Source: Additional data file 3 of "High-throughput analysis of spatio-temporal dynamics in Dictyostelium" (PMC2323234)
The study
The authors use a camera robot to film the development of over 2,000 clonal populations of the social amoeba Dictyostelium discoideum, most of them insertional mutants, and score how each differs from the parental strain at each stage.

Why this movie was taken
It is the wild-type (AX4) reference for the later part of development. Cells grown in liquid medium were starved as a monolayer on 1% non-nutrient agar in a six-well plate at 22°C. The same sample was filmed earlier in Additional data file 1. Single panel, bright-field, grayscale; no fluorescent marker. By the paper's protocol, this second session follows about 10.5 h of earlier filming and lasts about 28.5 h, with 800 frames at 127 s intervals. The field is 16.8 × 12.6 mm (about 52 µm per pixel if uncropped). No clock or scale bar is printed. About half the frames in this file are repeats, so the spacing of distinct frames is unsure.

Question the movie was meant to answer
How do the shape, position and movement of the multicellular structures change during later development in wild type?

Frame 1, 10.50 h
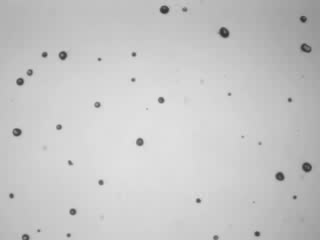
These are starved *Dictyostelium* amoebae that have gathered into separate multicellular mounds, each about to develop largely on its own. Starvation is known from other work to make the cells relay pulses of cAMP and crawl up the gradient, so a monolayer breaks into territories that each collect at one centre. Within a mound, adhesion and a slime sheath hold the cells together while they differentiate into prestalk and prespore types. Prestalk cells sort to a tip, which acts as organizer. The mound then extends into a finger, which either culminates in place or falls over and migrates as a slug before forming a stalk topped with spores.

Aggregation is essentially over here: nearly forty compact, dark bodies, counting the smallest, stand on almost clear agar with no streams feeding them. They range from under 0.2 mm to about 0.5 mm across if the field is uncropped. The earlier filming of this sample shows some of the largest ones at the centres of the broadest stream territories, so size probably reflects how many cells each territory captured. Most look round from above, as mounds or upright tipped mounds would; this view cannot resolve height. One large body near the edge is already oblong and may be starting to elongate or topple. The movie will show when the wild-type structures extend, whether they travel, and where they settle.

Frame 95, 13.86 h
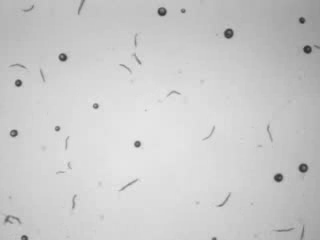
Many mounds have become migrating slugs. Before toppling, several shrink in footprint while staying round, as the medium-sized body near the centre does. This fits a mound rising into an upright finger seen end-on, which then falls onto the agar as a slender rod. The first clear rods appear around 11.6 h and most have toppled by 13.3 h, so onset is spread over nearly two hours.

Once down, slugs reach about 1 mm long and bend as they turn; one travels roughly 2 mm in just over two hours, if the field is uncropped. Their headings share no obvious direction. From other work, the prestalk tip steers while cells throughout push against the slime sheath. Faint marks at some vacated sites are probably abandoned cells or sheath.

One irregular mound yields at least two small slugs, probably from competing tips. The largest mounds stay round and in place, but so do a few small ones, so size alone does not decide. The oblong body rounded up, contrary to my suggestion that it was toppling.

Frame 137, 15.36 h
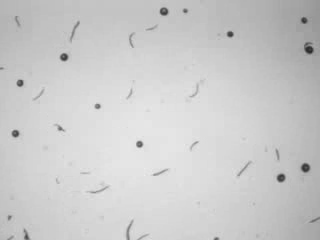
The slugs are still migrating, and speed appears to scale with slug size. Several long slugs cover about 1.5–2 mm in 1.5 h, while two tiny ones manage only about 0.5–0.8 mm (uncropped field). This agrees with other work showing that longer slugs travel faster, though its mechanical basis is debated. Most trace wide curves rather than holding a heading, as expected if each tip steers without a strong shared cue.

Slugs now meet standing neighbours. One reaches a small mound by about 14.6 h and lies across it; by 15.36 h the two form an irregular, elongated body. Another bends around a large mound near the edge, and a third joins one near the opposite corner. These may be chance collisions or attraction to tip signals, and neither fusion nor cell mixing can be confirmed.

One of the largest mounds narrows markedly by about 14.4 h but stays round, probably rising into a finger, so large mounds can extend late rather than remain inactive.

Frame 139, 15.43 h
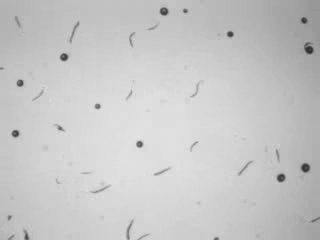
Slug migration simply continues over these four minutes, with no new toppling or culmination. The larger slugs near the lower centre advance along their own long axes by roughly 0.1 mm, in line with their earlier pace of about 1 mm/h. The tiny slug nearby barely shifts. Both ends of the larger slugs move the same way, so they are travelling rather than only stretching, as expected if cells along the body generate traction behind the tip.

Two slugs are extending toward standing mounds: a long one at upper left and a shorter one beside the pair of large mounds at right. Neither has made contact, so attraction cannot yet be told from a chance heading.

The round mounds stay in place with unchanged footprints. The slug curled around the large mound near the edge and the irregular joined body also hold still, so contact has probably stalled them, though four minutes is too short to show whether they have merged.

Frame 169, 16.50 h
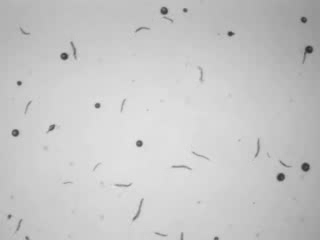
Slugs are getting past standing mounds rather than being captured by them, while further mounds begin to extend. The long slug nearing the upper-left mound bends aside and passes alongside it. The one by the uppermost large mound touches its edge, curves beneath it and is leaving by 16.5 h. The slug curled around the mound near the right edge works its way around and now points away, so my suggestion that contact had stalled it was wrong. Another slug turns into the gap between the two large mounds at right. Simple attraction now looks less likely; contact guidance, or repulsion by signals such as ammonia (a known slug repellent), could explain the turns.

The irregular joined body also was not stalled: it creeps about 0.4 mm, its slender end leading as it turns. This fits one dominant tip steering a merged mass, though cell mixing remains unseen.

One left-hand mound narrows by about a third, probably rising as a finger, and one at upper right grows a pointed projection from about 16.3 h, probably a finger starting to topple.

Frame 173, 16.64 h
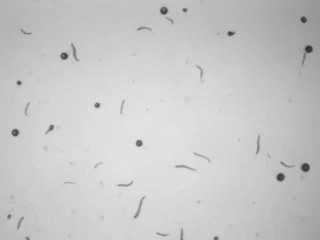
The slugs keep migrating, and several show how they steer: the leading end turns first and the body follows. One near the left edge hooks its front sharply, one right of centre swings its front sideways, and one near the lower centre curves its front up while its rear is still straight. This supports prestalk tips setting direction while cells behind supply traction. The larger slugs advance about 0.15–0.2 mm in eight minutes (uncropped field), so they have not slowed.

The slug beside the upper-left mound veers further away, and the one at the right edge has almost pulled its rear off its mound. Both are continuing past, not being captured.

The joined body becomes club-shaped: its slender end pushes forward as its bulky rear narrows, probably because cells are moving into the advancing part behind one dominant tip. The upper-right mound's projection grows only slightly, so it has not toppled. The round mounds are unchanged, and no culmination is visible.

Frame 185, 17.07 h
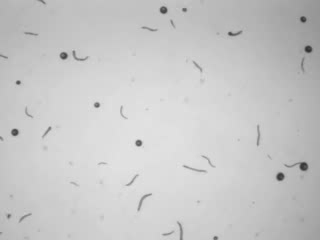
The slugs keep migrating while two bulky bodies become slugs themselves, and a common heading is emerging: about four in five travelling slugs now gain ground rightward while the mounds stay fixed. In the upper-right mound, the projection lengthens steadily into a curved rod about 0.7 mm long, with a dark bulge still at the old site. The finger is probably coming down onto the agar from the tip backward, its rear still partly upright. The club-shaped joined body loses its swollen rear and becomes a slim rod, supporting the idea that one leading tip reorganizes the whole mass.

The slug beside the upper-left mound bends almost at a right angle as its front heads away, and the one at right has pulled clear of its mound. However, the slug in the gap between the two large mounds curves its front toward one of them and touches it by 17.07 h. That mound's centre moves only about 0.05 mm toward it beforehand, undoing a similar earlier shift the other way, so it may be a swaying upright finger but does not clearly lean to meet the slug. Contact is not always avoided, then; whether this is attraction or chance remains open.

Larger slugs still travel about 1 mm/h, while the faintest barely moves. A shared heading could mean the tips sense a common cue, though none is visible. No culmination is visible.

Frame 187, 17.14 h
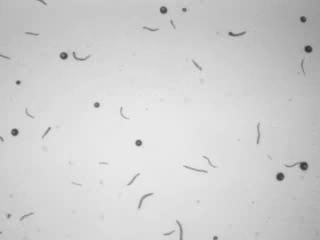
The upper-right finger is still coming down and lengthening: its far end advances about 0.2 mm in four minutes while its rear stays near the old mound site, making a rod about 0.9 mm long (uncropped field). Larger slugs mostly move 0.05–0.1 mm in this time, so the finger is probably still being laid onto the agar or stretched by its tip, rather than crawling as a whole. Its rear bulge has thinned, which suggests cells are feeding forward.

Turning slugs keep their bends nearly fixed on the agar while front and rear move along. This is clear in the slug beside the upper-left mound and the one at lower centre. Cells behind therefore follow the path set by the tip.

One faint, slender slug at lower left keeps pace with much larger ones, so size is only a loose guide to speed, although four minutes is a short test. The slug touching the large right-hand mound barely advances and remains distinct. No standing mound topples or culminates.

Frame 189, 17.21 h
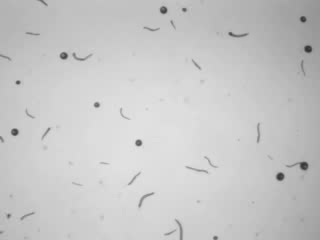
The slugs keep migrating, and the upper-right finger is still lengthening as it becomes a slug. Its front advances another 0.1 mm or so while its rear bulge stays at the old mound site, making a rod about 1 mm long (uncropped field). The front therefore still outpaces the rear, probably because cells at the back have not yet fully entered the crawling body.

The slug beside the upper-left mound behaves similarly on a smaller scale: its front moves on while its rear hardly shifts. Front and rear can thus advance out of step, as expected of a deformable cell mass rather than a rigid rod.

At the large right-hand mound, the touching slug's rear moves up slightly while its front stays at the mound's edge. It may be compressing, climbing or starting to merge, and this view cannot tell which. At the lower edge, a small slug is closing on the side of a much larger one, without clear contact yet. The standing mounds are unchanged.

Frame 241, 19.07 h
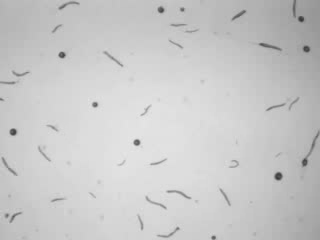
Migration still dominates, and two more standing structures give rise to moving bodies. At the large right-hand mound, a rod emerges opposite the touching slug from 17.50 h, while the slug's rear is still outside; the rear disappears into or over the mound by about 17.9 h. The slug may therefore cross first, but the rod then grows to roughly 1.8 mm including its basal bulb (uncropped field), twice the slug's length, while the mound loses about 40% of its optical mass. Mound cells are probably being drawn out behind the slug's tip, or by a finger that toppled on contact. Passage of the slug alone cannot explain this.

A small left-hand mound points outward by 17.82 h and becomes a slender slug by 18.46 h, so small mounds can also extend late. The upper-right finger completes its transition: its bulge vanishes and the whole body leaves its site, trailing a faint line, probably collapsed slime sheath.

At the lower edge, two slugs touch, then separate. One leaves, while the other extends from a dark, stationary bulge; cells may have been exchanged, but this is unseen. Another slug curls into a tight hook, showing how sharply a tip can turn.

The rightward tendency persists, with about three-quarters of travelling slugs gaining ground that way. A weak shared cue sensed by the tips is plausible but unproven. No culmination is visible.

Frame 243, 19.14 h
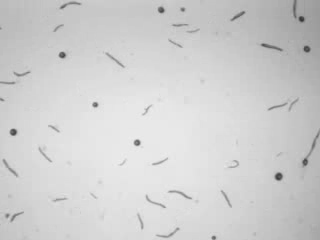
The slugs continue steady migration, with no sign of settling to culminate. Larger ones advance about 0.06–0.1 mm in four minutes (uncropped field), close to their earlier 1 mm/h or so. Another body is just entering at the upper-left edge, probably a slug from outside the field.

The hooked slug lengthens its lower arm while its upper arm shortens, and the bend barely moves. Its body is therefore being drawn around a curve already set by the tip. In the slug that came from the upper-right finger, the rear now advances more than the front and the body shortens slightly, reversing the earlier lag; the trailing cells are probably catching up.

At the lower edge, the front of the bulge-anchored slug creeps on while its bulge stays put, so it is still stretching. Two slugs at right are converging, without clear contact. The fused body still has its basal bulb, and the standing mounds are unchanged.

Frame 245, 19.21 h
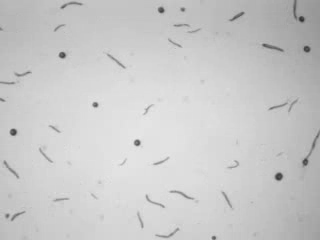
The slugs keep migrating and keep the shared heading that has built up over the last two to three hours. Roughly three-quarters of those whose direction can be read, including nearly all in the left half, advance rightward or diagonally down to the right while the standing mounds stay fixed, so this is real movement. Slugs are known to follow light and temperature gradients, so a lateral cue steering the tips is plausible, though unproven. The shared bias is incomplete: the right half is nearly evenly split, and the thick slug at upper right and several at lower centre head leftward or upward.

Larger slugs cover about 0.05–0.08 mm in four minutes (uncropped field). The hooked slug's upper arm shortens further as its lower arm extends slightly, so the body continues around the tip's earlier turn. At the top-right edge, a slug's front draws level with a standing mound without clear contact. The converging pair remains separate, and no structure topples or culminates.

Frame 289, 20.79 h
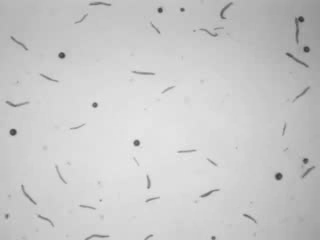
Slug migration dominates, and close encounters usually end with separation. The converging right-hand pair touch by about 19.5 h, overlap, then leave on separate headings. The upper-centre pair stay joined for roughly an hour before two bodies reappear, unequal in length, with a small dot behind; cells may have been exchanged or shed. The slug at the top-right mound slides past it. Sheaths probably help bodies stay distinct, but contact time and angle may matter.

At the right edge, the long rod leaves its basal bulb, which persists as a small rounded mound. The bulb keeps only about two-fifths of the optical mass the mound had at 17.2 h, while the large mound beside it has lost far less. Most of the mound's cells therefore left in the rod, several times more than the visiting slug could have brought. This favours recruitment behind one tip, though it was incomplete.

Most left-half slugs still head rightward or down-right at about 1 mm/h (uncropped field), supporting a shared bias. The thick upper-right slug, however, turns its tip from leftward through upward to up-right, its body following.

Two tiny, faint bodies contract into nearly stationary dots, possibly rising to culminate, though rounding up or collapse would look similar. No stalk is resolvable, and most large mounds remain in place.

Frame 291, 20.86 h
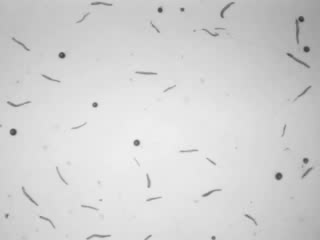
The slugs keep migrating, and the rightward bias now extends beyond the left half. Nearly all left-half slugs and most right-half ones gain ground rightward, tilted up or down, by about 0.1 mm in four minutes (uncropped field), and another body enters at the left edge. A field-wide lateral cue sensed by the tips remains plausible. At least five slugs do not follow it: several move upward, up-left or down-left, so any cue is weak or not every tip responds.

Some bodies shorten as front and rear fall out of step. Beside the small mound at lower right, a slug's upper end draws in by roughly 0.1 mm while its lower end barely moves, leaving a faint trace, probably sheath. Its tip has probably paused while rear cells push forward. The long slug below the top-right mound similarly closes up from behind. These short pauses need not mean culmination. The standing mounds and tiny dots are unchanged, with no visible stalks.

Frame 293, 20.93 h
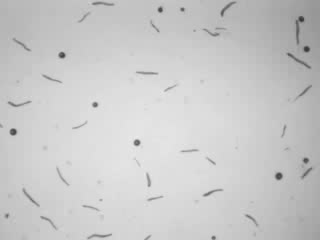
The slugs keep migrating, and the rightward bias persists. Most bodies in the left half and centre gain about 0.04–0.07 mm in four minutes (uncropped field), and the newcomer at the left edge moves further in. The same few still head upward or up-left, so the mixed response noted earlier holds.

Several slugs move front and rear out of step. The long slug below the top-right mounds, which had just closed up from behind, now pushes its lower end forward while its upper end stays put. A slug near the lower right edge also extends this way. Right of centre, another slug's rear catches up while its front barely moves. Shortening and stretching thus seem to alternate within ongoing migration, probably because traction varies along the cell mass or the tip briefly hesitates.

The slug beside the small lower-right mound has stopped shortening and scarcely moves; whether it is pausing or settling is unclear. The standing mounds and dots are unchanged, with no visible culmination.

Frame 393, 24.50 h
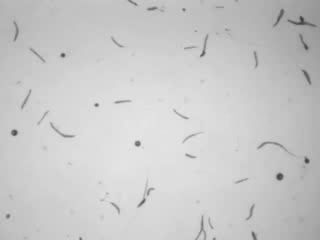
Slugs still dominate, and previously inert mounds are now joining them. Below the top-right corner, a mound grows a projection by 23.89 h and is a rod with a basal bulb by 24.50 h, probably a finger coming down. At the upper edge, another becomes oblong from about 22.1 h and stretches into a wavy body; much of its mass has gone by 24.50 h. Two left-half mounds narrow, probably rising as fingers.

The shared heading is lost: it is still strong at about 22 h, but by 23 h slugs are split almost evenly between rightward and leftward, and one reverses leftward after approaching a mound. Larger ones still make about 1 mm/h (uncropped field). A steady lateral cue now looks less convincing, unless the cue itself has changed.

Two crossing pairs, at centre right and upper centre, meet and separate again. A long slug enters from the right edge and passes a mound that stays put. At lower centre, a thin body stretches for over an hour from a fixed dot, until a thicker slug meets its free end at about 23.5 h and crawls up alongside it. By 24.50 h the dot has faded, a compact dark body lies where they met, and a slug is emerging from it. Their material has probably partly merged. No definite culmination is visible.

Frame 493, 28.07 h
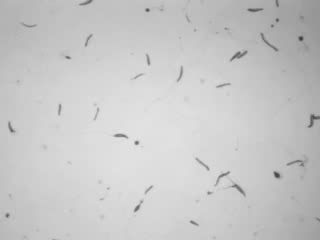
Late slug formation is now widespread, while other bodies contract, so wild-type structures are well out of step. Former mounds at the left edge, right edge and upper left stretch into slugs; the upper-left one divides, its rear part staying behind as a small body. A tiny left-hand mound becomes a slender slug after narrowing, supporting the finger interpretation. The large lower-right mound has begun to point.

At lower centre, the emerging slug leaves by about 24.8 h with less than half the optical mass of the thick slug that arrived, while the body left behind holds more than the thin one had, so cells were probably transferred. That body rounds up by 25.1 h but re-elongates from about 26.9 h, showing that rounding is reversible. The wavy upper-edge body also rounds up.

Two slugs meet at upper right, run on in tandem from about 25 h and end up side by side, still distinct. Two compact dark dots are left where they met by 26.4 h, and stay fixed; they may be abandoned clumps or small fruiting bodies seen end-on, and no stalk is resolvable. Nearby, the bent body below the top-right corner divides around 25.5 h. Its rear portion becomes round by 27.5 h, so my toppling-finger account was incomplete.

Headings are now almost evenly spread, so the rightward bias has gone.

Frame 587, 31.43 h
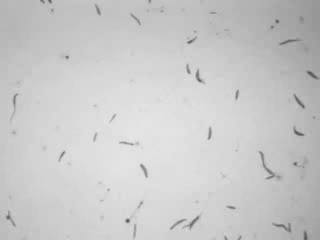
The slug phase persists but is slowing, and rounding again proves reversible. Typical slug speed falls from nearly 0.9 mm/h a few hours earlier to about 0.55 mm/h by 30 h (uncropped field, repeated frames making timing approximate). The round body below the top-right corner narrows until about 29.8 h, then stretches to roughly 1.2 mm. The upper-edge body re-elongates by 29.2 h and heads out of the field. My suggestion that these two were settling to culminate was therefore wrong; they probably rose briefly as fingers or paused.

Two mounds extend around encounters with slugs. A slug brushes past the central mound at about 29.2 h, after which the mound becomes a slender slug pointing away from its faint remnant. The large lower-right mound was already pointing before another slug met it, so contact may aid toppling but is not required. The tandem slugs separate; one then joins another slug for about an hour before two bodies reappear.

Culmination has several candidates. At lower centre, a round body creeps away from a small blob as a thin thread lengthens between them, possibly a leaning stalk, though a sheath trail would look similar; a second slug crawls up behind it at about 28.5 h and has moved off by 31 h. The two dots at upper right stay dark, compact and fixed, unlike the slugs that round up and move on.

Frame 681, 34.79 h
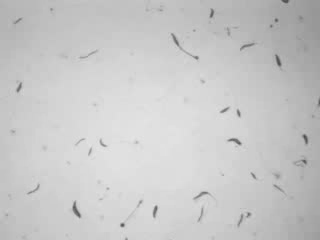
Slug migration continues and is slower still: several fairly straight-running bodies cover only 0.3–0.7 mm/h (uncropped field), against about 1 mm/h earlier. Slugs are also shorter, and larger slugs are known to move faster (PMC12088058), but bodies of matched length, 0.8–1.2 mm, have slowed too, from about 0.9 to 0.65 mm/h. Size loss alone therefore cannot explain it; spent reserves may contribute, though repeated frames make timing uncertain.

At upper centre, two parallel slugs join at one end by 32.5 h and clump by 33.1 h. They then stretch into a single body of about 1.8 mm with a basal bulb. No second slug emerges, and the joined body keeps all the optical mass the two brought, so fusion behind one tip is likelier here than in earlier encounters, although the bulb may hold one slug's cells. At lower centre, by contrast, two slugs curl around each other and separate.

Single slugs at the left and right edges also curl into tight hooks and reopen. The upper-left dot, the part of a divided mound that stayed behind, becomes a slender slug, so leftover cells can still organize a moving body hours later.

At lower centre, the culmination candidate's round body creeps only about 0.1 mm/h as its straight thread reaches 1.5 mm, resembling a leaning stalk, but sheath is not excluded. The two upper-right dots remain unchanged.

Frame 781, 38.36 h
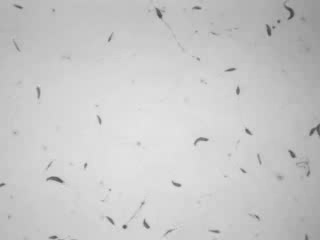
The slugs are still migrating, slowly and with shorter bodies, and they now share a heading again, this time leftward: about six in seven of the travelling bodies gain ground that way. A common cue acting on the tips is plausible, and it would have reversed since the earlier rightward phase, but nothing visible identifies it. Measured against fixed remnants, clear runners cover about 0.3–0.6 mm/h (uncropped field), so the slowing persists. Several are visibly stubbier; in other work, migrating slugs leave prestalk cells behind in the slime trail (PMC4627915).

The upper-centre mass pulls most of its material into a compact body about 0.7–0.8 mm long, advancing roughly 1.8 mm as its bulb dwindles to a remnant. No second slug leaves, which strengthens the case for fusion behind one tip. Its thin, broken tail is probably collapsed sheath and abandoned cells.

At lower centre, the round body and its 1.5 mm thread keep a fixed length, even after another slug pushes against the body around 36 h and moves on. A finished stalk with spore head fits, but the upper-centre tail shows that a trail can look like a stalk. The two upper-right dots, the larger about as wide as this body, are equally fixed.

At lower right, a slug rounds to a dot by 37.2 h, then re-elongates by 38.36 h, so rounding remains reversible this late.

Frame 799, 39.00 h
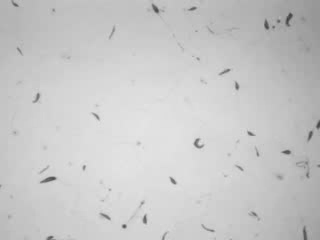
The slugs are still migrating and steering at about 39 h, close to the expected end of filming, so delayed culmination is the main outcome here. Nearly all travelling bodies still gain ground leftward, 22 of 25 tracked, and clear runners cover about 0.3–0.55 mm/h (uncropped field). At centre right, an arched slug curls into a tight C: its lower end sweeps around while its other end is drawn in. Near the right edge, another swings its front leftward before its body follows. Even these shortened slugs therefore seem to keep a steering tip. Two touching bodies at the right edge separate cleanly, probably helped by their sheaths.

The fused upper-centre slug advances about 0.3 mm while its stationary tail fades and breaks up, supporting discarded sheath. By contrast, the lower-centre body and thread stay intact and fixed, still the best fruiting-body candidate, although spores and stalk remain unresolved. The two compact upper-right dots also stay put as slugs move past on either side; they could be short fruiting bodies seen end-on or abandoned clumps. In other work, moisture prolongs migration, and ammonia favours it over culmination (PMC12711200); either could be delaying culmination here.

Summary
Starved *Dictyostelium* cells act together: from other work, cAMP relay gathers them, and a prestalk tip steers while cells behind provide traction inside a slime sheath. At 10.5 h nearly forty compact mounds stand separately. The first topple into slugs around 11.6 h, and by 16.64 h many slugs are migrating, turning tip-first with their bodies following. Larger slugs cover about 1 mm/h (uncropped field) and small ones less, as reported elsewhere (PMC12088058). Mounds join them over many hours, some after narrowing, probably as they rise into fingers. The central and large lower-right mounds still stand at 24.50 h but extend around 29–31 h; at 39.00 h only faint remnants mark these sites. Most encounters end in separation, although two slugs probably fuse around 33 h. Most slugs head rightward from about 16.5 to 22 h, headings scatter from about 23 h, and most head leftward from about 35 h to the end. Slugs slow gradually from about 27 h, to roughly 0.3–0.6 mm/h, and become stubbier. Most bodies remain slugs at 39.00 h. One lower-centre body with a thread, and perhaps two fixed dots at upper right, may be fruiting bodies. Repeated frames make times and speeds approximate.

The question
This movie answers the question partly. Shape and movement through the slug stage are clear: round, stationary mounds (10.50 h) become slender, roaming slugs (16.64 and 19.14 h), joined by late starters (24.50 h and after), then shorter, slower bodies (39.00 h). Position changes from fixed aggregation sites to a dispersed population that keeps moving, so most final locations are not established. Rounding does not mark the end of migration: bodies that round up often re-elongate, as late as 38 h. Culmination is poorly answered. The top view cannot resolve height. The lower-centre body with its 1.5 mm thread, fixed from about 36 h, and the two compact dots fixed from 26.4 h are the only candidates, without visible spores or a confirmed stalk. In another study, wild type on buffered agar finished fruiting bodies by 24 h (PMC12711200). Wild type here is therefore asynchronous and mostly still migrating, an important baseline before calling a mutant delayed.

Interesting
Mounds leave over roughly twenty hours, with several of the largest among the last. Larger masses may accumulate more ammonia or establish a dominant tip later, but some small mounds are late too. I am confident of the stagger, not the cause. Measure mound volume and tip formation from the side, with ammonia removed or added.

Slugs share a heading twice, in opposite directions. The mean heading vector, about 0.5 in both phases, exceeds that of slugs kept in the dark and reaches the low end of those in lateral light (PMC12088058). A weak light or temperature gradient that reversed would fit, but so might an interaction among slugs. The movement is real, measured against fixed structures; the cue is a guess. Repeat with uniform light, then with an imposed gradient that is switched.

Colliding slugs usually separate, yet cells can change hands. At lower centre, the slug leaving an encounter at 24.8 h has less than half the optical mass of the one that arrived, and the round body left behind becomes the threaded culmination candidate. Around 33 h another pair keeps its combined mass in one body. Separation is clear; transfer and fusion are inferred. Collide slugs made from differently labelled clones, track cells and tips, and add a stalk-gene reporter such as ecmB to see which rounded bodies truly culminate.

